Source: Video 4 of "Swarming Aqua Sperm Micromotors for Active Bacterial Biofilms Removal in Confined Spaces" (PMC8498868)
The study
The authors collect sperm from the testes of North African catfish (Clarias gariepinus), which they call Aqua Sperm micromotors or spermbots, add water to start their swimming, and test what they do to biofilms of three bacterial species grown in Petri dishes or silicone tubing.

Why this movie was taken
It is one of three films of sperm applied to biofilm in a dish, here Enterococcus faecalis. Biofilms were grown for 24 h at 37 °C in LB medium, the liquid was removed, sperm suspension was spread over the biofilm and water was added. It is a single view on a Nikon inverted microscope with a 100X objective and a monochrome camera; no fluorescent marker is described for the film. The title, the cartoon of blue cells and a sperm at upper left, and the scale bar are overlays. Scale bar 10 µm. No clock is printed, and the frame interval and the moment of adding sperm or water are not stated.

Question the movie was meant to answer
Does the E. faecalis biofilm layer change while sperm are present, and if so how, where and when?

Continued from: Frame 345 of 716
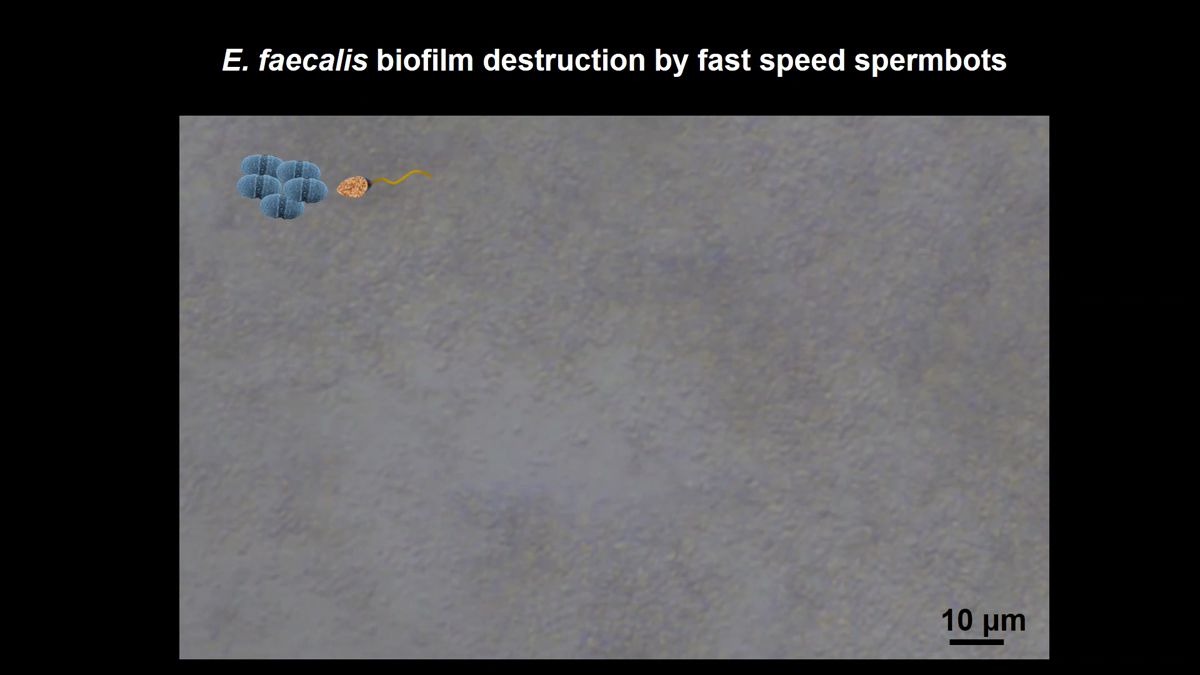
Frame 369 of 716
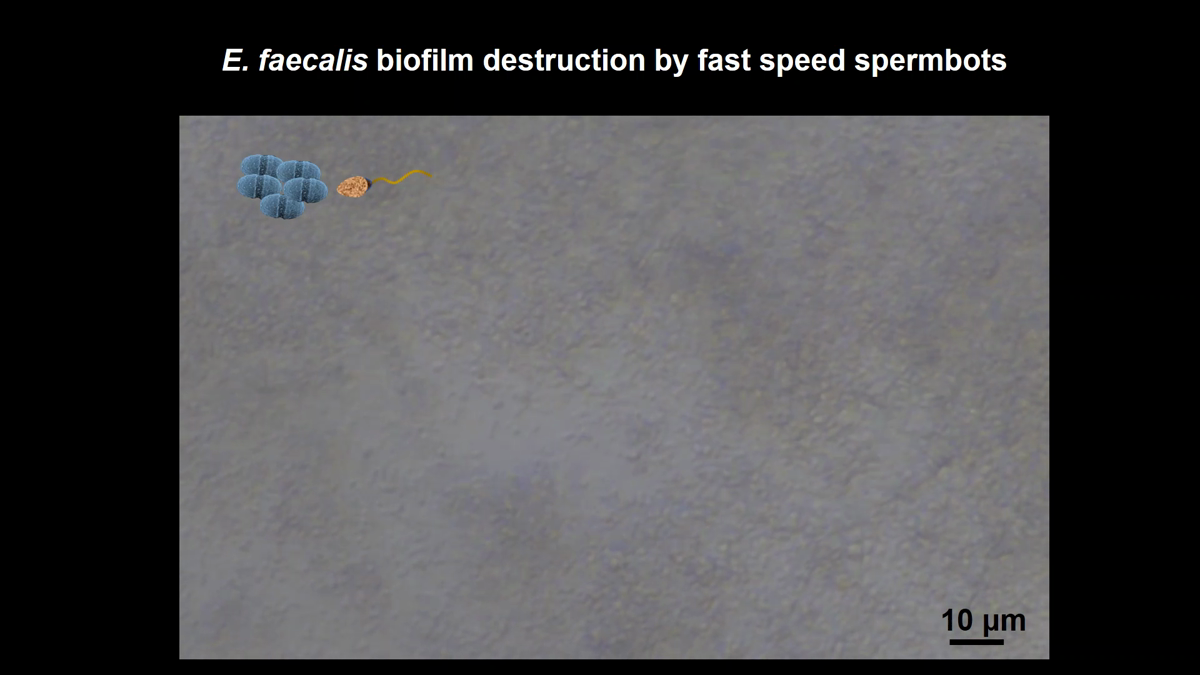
The *E. faecalis* film may be buckling on its right side, the part still moving, although it is not opening into a gap. Right of centre a smoother patch appears by about frame 353, and along its lower side a thin, oblique dark line roughly 10-20 µm long becomes clear by frames 361-365 and persists to frame 369. The dark point on this line travels about 3 µm obliquely toward the upper right from frame 353, close to the movement of the cells around it. It therefore behaves as part of the sheet, not as material floating above it.

A matrix-bound layer that still slides on one side while the left and centre are almost at rest, moving less than about 1-2 µm here, could wrinkle or begin to part along such a line. No bare dish shows beside it and no clump leaves. A flagellum is unlikely, because no head is identifiable and the line does not beat.

What loads the film, unseen sperm or water flow, remains unresolved.

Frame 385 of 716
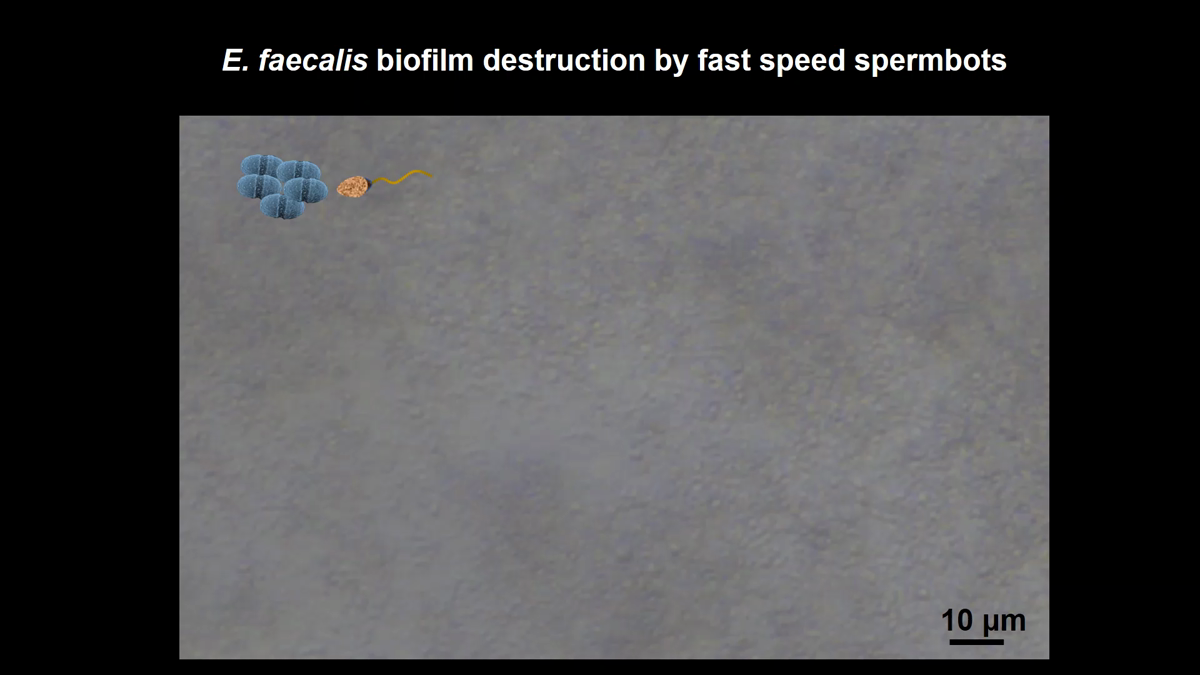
The *E. faecalis* film has not torn: the oblique dark line right of centre loses its continuity after about frame 372 and opens no gap. By frames 377-380 only a short dark fragment remains. It moves about 3.5 µm toward the upper right by frame 385, much as the surrounding cells do, so it belongs to the sheet and not to material drifting above. A crack would be expected to widen or persist, so a shallow fold that relaxed fits better.

A new change begins on the opposite side. The left and lower parts of the layer turn darker and softer by frame 385, over tens of micrometres, although their cells move less than about 1 µm. Cocci cannot gather that fast without moving, so something is probably shading the film, such as out-of-focus material in the fluid above or a change in the liquid surface. The pale region contrasts less with its surroundings partly for this reason.

No clump leaves and no sperm is identifiable, so any loading remains unattributed.

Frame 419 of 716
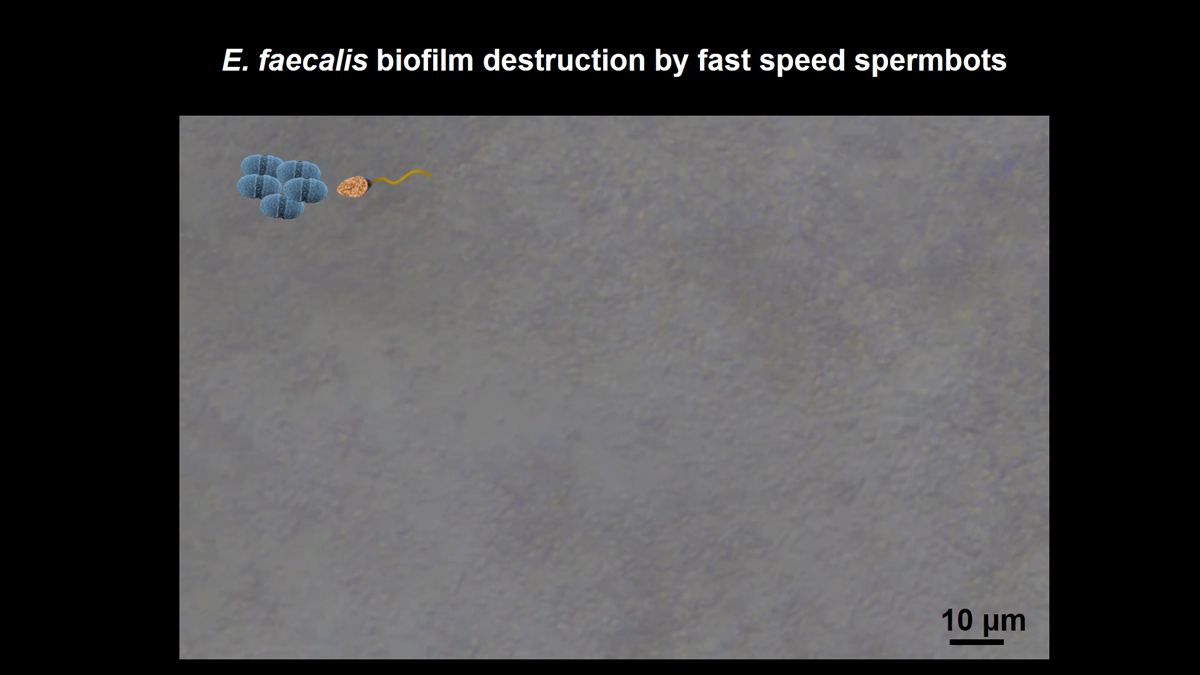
A broad, faint shadow is crossing the *E. faecalis* layer, and it accounts for much of what seems to happen to the biofilm here. The darkening present on the left at frame 385 advances obliquely through the pale region and reaches the centre by about frames 405-419. It travels at roughly 1 µm per frame, whereas the packed cells shift only about 1 µm over the whole interval, or 3-4 µm on the right side. It therefore moves independently of the bacteria: out-of-focus material in the fluid is likely, possibly loosened matrix or a sperm aggregate, though uneven light from the liquid surface could do the same.

Grain fades along the upper side of the pale region from about frame 396, and a second smooth patch about 15 µm across appears beside the dark mottled area by frame 402. Both changes coincide with the shadow, so thinning or sinking of the film cannot be inferred from them.

No border opens, no clump is seen leaving and no individual sperm is identifiable.

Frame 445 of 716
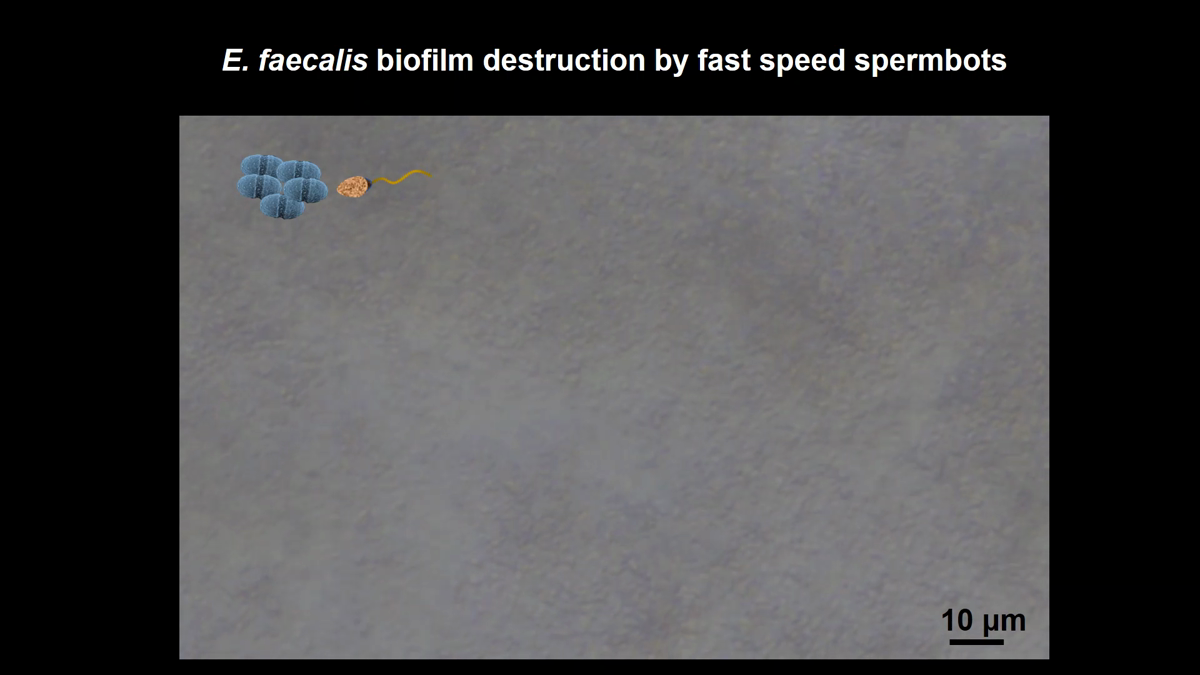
The passing shadow moves off the left-centre of the *E. faecalis* layer and onto its upper right, and the film beneath proves largely unchanged. The pale region, nearly lost at frame 419, brightens again from about frame 428, and by frames 436-445 it joins the second smooth patch in one diffuse pale band some 40 µm long. Cells in the left and centre move less than half a micrometre meanwhile, and those on the right 1-2 µm. With so little motion, the apparent merging is better explained by returning light than by matrix and cocci pulling back or new thinning.

The band still shows little grain, so bacteria there may remain sparse or slightly out of focus, as they were before the shadow arrived. Texture softens toward the right and the upper right darkens, consistent with the shadow's advance.

There is no sharp border, clearly bare dish or departing clump. No sperm head or flagellum is identifiable, so biofilm destruction by sperm is not shown.

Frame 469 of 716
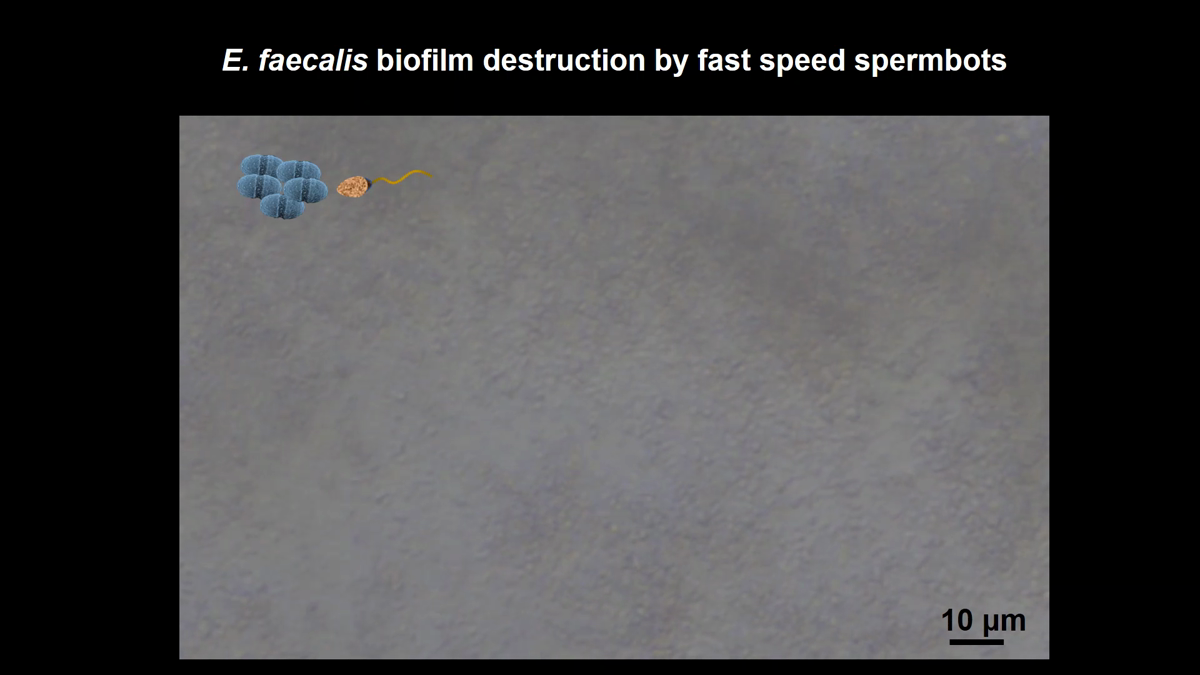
The shadow now lies over the upper right of the *E. faecalis* layer, darkening it most at about frames 457-469, while the film itself is nearly still. Cocci in the upper right lose their grain as the darkening arrives, but their neighbourhood has moved only 1-2.5 µm, so bacteria almost certainly remain there, shaded or blurred by material above. A stripped area should turn paler. Toward the lower right, where the shadow is absent, cocci stand out more sharply by frame 469. These opposite changes follow the shadow's position and need no tilting or undulation of the sheet.

A narrow pale strip between the dark mottled area and the darker patch near the right margin becomes more distinct by about frames 449-453. It moves with the surrounding cells, so it is probably a feature of the film, such as a thin seam or fold; grain borders it without a sharp edge.

The central pale band persists and regains some grain on its upper side. No clump is seen leaving and no sperm is identifiable.

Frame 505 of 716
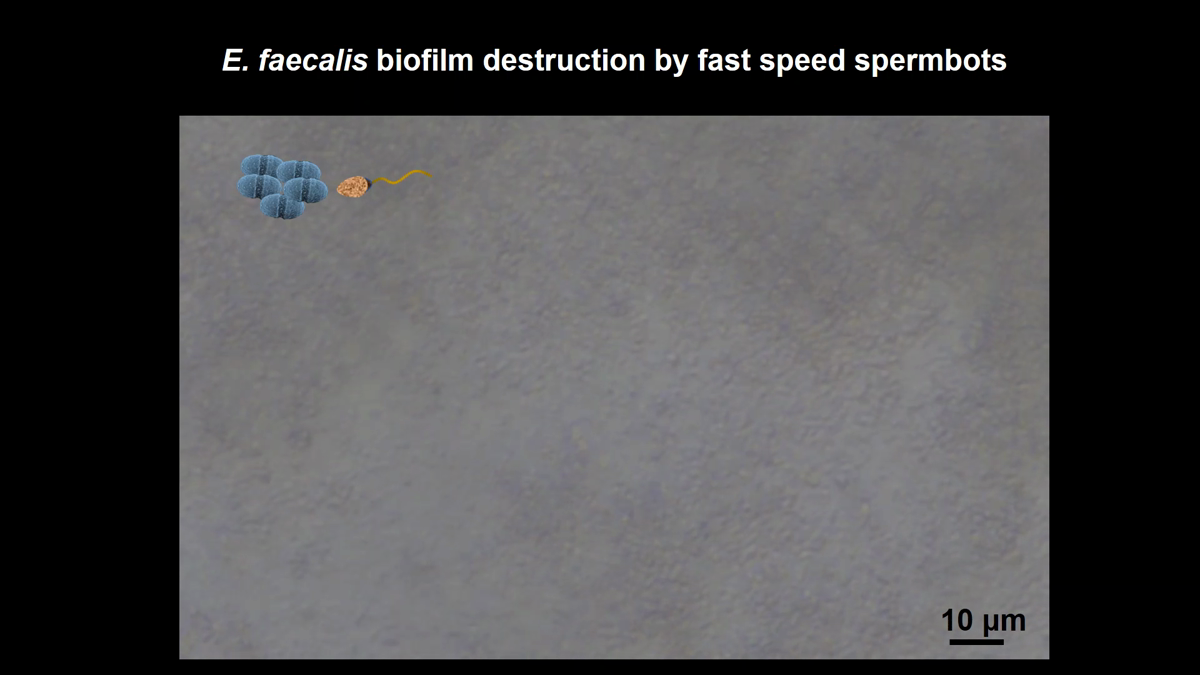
The shadow is leaving the *E. faecalis* layer through its upper right corner, and the cells it covered are still there. From about frame 481 the grain of packed cocci returns in the upper right and improves through frame 505, which confirms that they had been obscured, not stripped.

The pale strip near the right margin has outlasted the shadow. It extends along the darker patch beside it and rides several micrometres toward the upper right, in the same direction as the neighbouring cells, which creep about 2-3 µm. It is therefore a lasting feature of the film, probably a thinner band or shallow fold; cocci border it diffusely and no bare dish is evident.

Elsewhere the film is almost at rest, moving about 1 µm or less, and its cell pattern is again easy to recognise from frame to frame. Cocci remain hard to see through the left-centre and lower left, which could be defocus or sparse cover. No clump leaves and no sperm is identifiable, so the force that moved the film earlier remains unattributed.

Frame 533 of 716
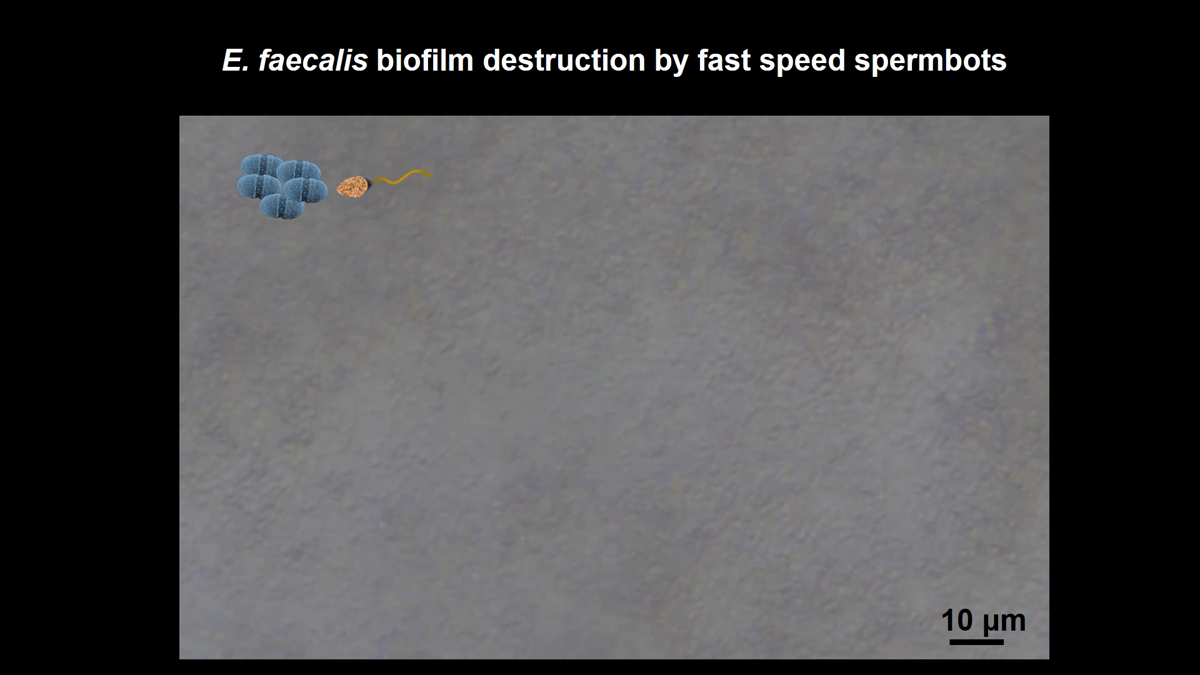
The *E. faecalis* layer is nearly at rest and stays connected, and its seam is not opening. The pale strip beside the darker patch near the right margin blurs around frames 514-519, then is distinct again by frames 524-533 within about 2 µm of its place, moving with the cells next to it. It has neither widened steadily nor gained a sharp border. A tear under continued load would be expected to spread, so a fold or thinner band in the matrix fits better.

Through the left-centre and lower left, cocci that were hard to see at frame 505 regain some grain by frame 533, which again argues that they had not been stripped. The dark mottled area below loses contrast and creeps only about 2 µm, chiefly toward the upper margin, as the rest of the film does at most. The drag on the sheet has therefore largely ceased, or the film has settled against it.

No clump leaves and no sperm is identifiable, so the layer appears cohesive and any remaining driving force is unseen.

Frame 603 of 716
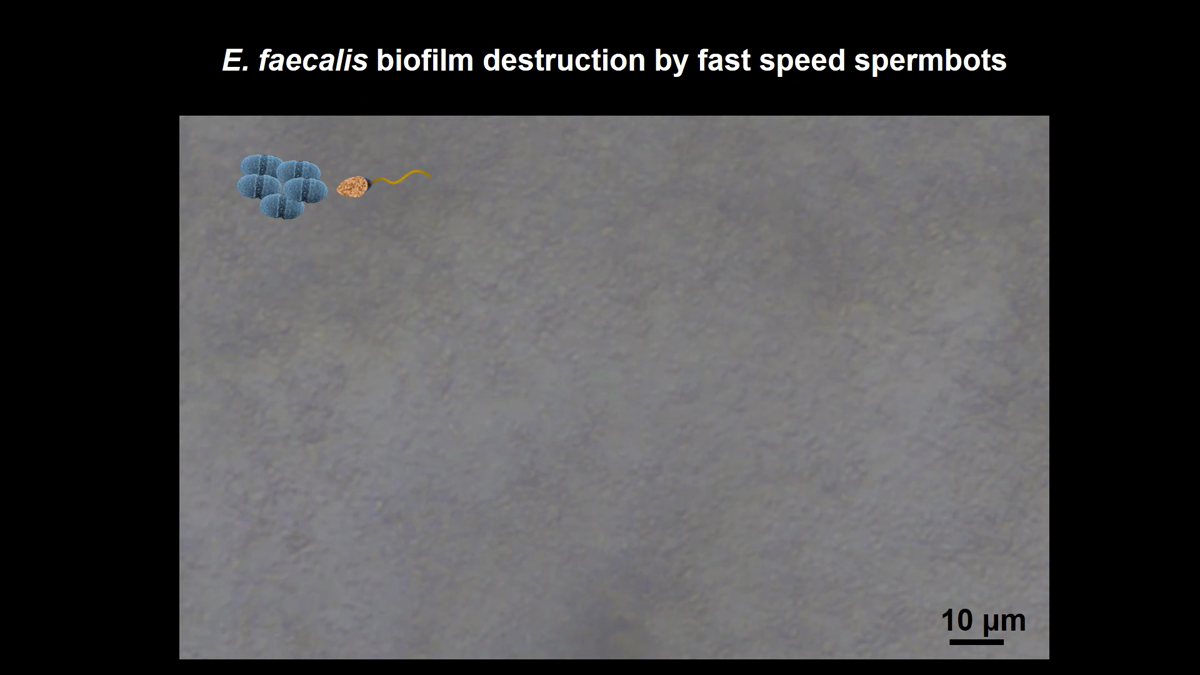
The *E. faecalis* layer stays a connected, almost stationary sheet, while a separate dark, diffuse mass begins to enter at its lower margin. The mass appears from about frame 560 and covers roughly 200 µm² of the field by frame 603. Over the same 70 frames the packed cells move only 1-3 µm. Non-motile cocci could not gather into such a mass without visible transport, so it more likely arrives from outside the field: a loosened or folded piece of biofilm, a cell aggregate or an out-of-focus sperm clump.

On the left, the darker zone shrinks back toward the upper margin, and the cocci below it become clearer, so bacteria there are still in place. A rough cluster of cocci in that area stays within a few micrometres of its position throughout.

Near the right margin the pale strip keeps its contrast and broadens into a diffuse band, without a sharp border or bare dish, which fits a thin zone in the film better than a tear. No departing clump or identifiable sperm appears.

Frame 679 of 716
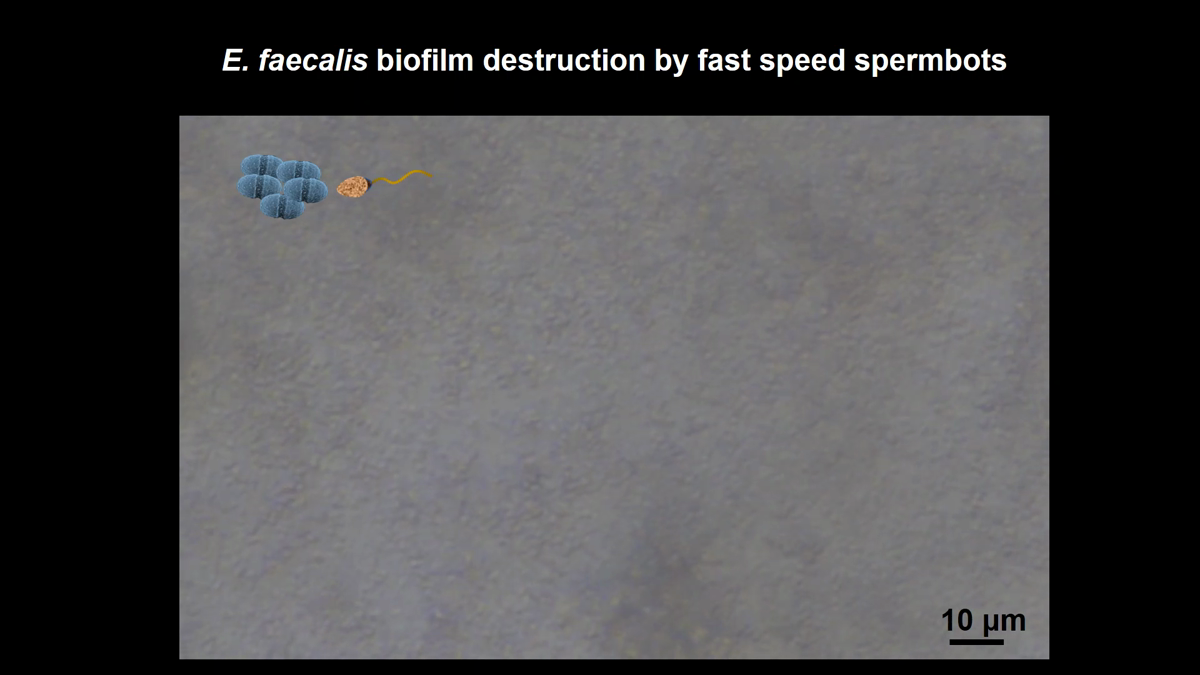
A dark mass is drifting through or above the *E. faecalis* layer, which itself stays closed and moves only 1-3 µm in these 76 frames. The mass advances from the lower margin, its visible centre shifting roughly 10 µm toward the right at a fairly steady pace, partly because more of it enters the field, and its upper edge reaches about 8 µm further in. It outpaces the cells around it, so it is not firmly bound into the sheet. Loose matrix, a bacterial aggregate or a travelling fold fits; an out-of-focus sperm clump remains possible. The darker zone in the upper right stays within a few micrometres of its place.

From about frame 671 a second dark area begins to appear at the left margin, so the first mass may not be a single event.

Cocci become harder to see right of centre at about frame 641 and toward the lower right through frame 679. These areas turn slightly darker rather than paler, which fits overlying material or defocus better than stripping. No bare dish or identifiable sperm appears, so the force moving the mass is unresolved.

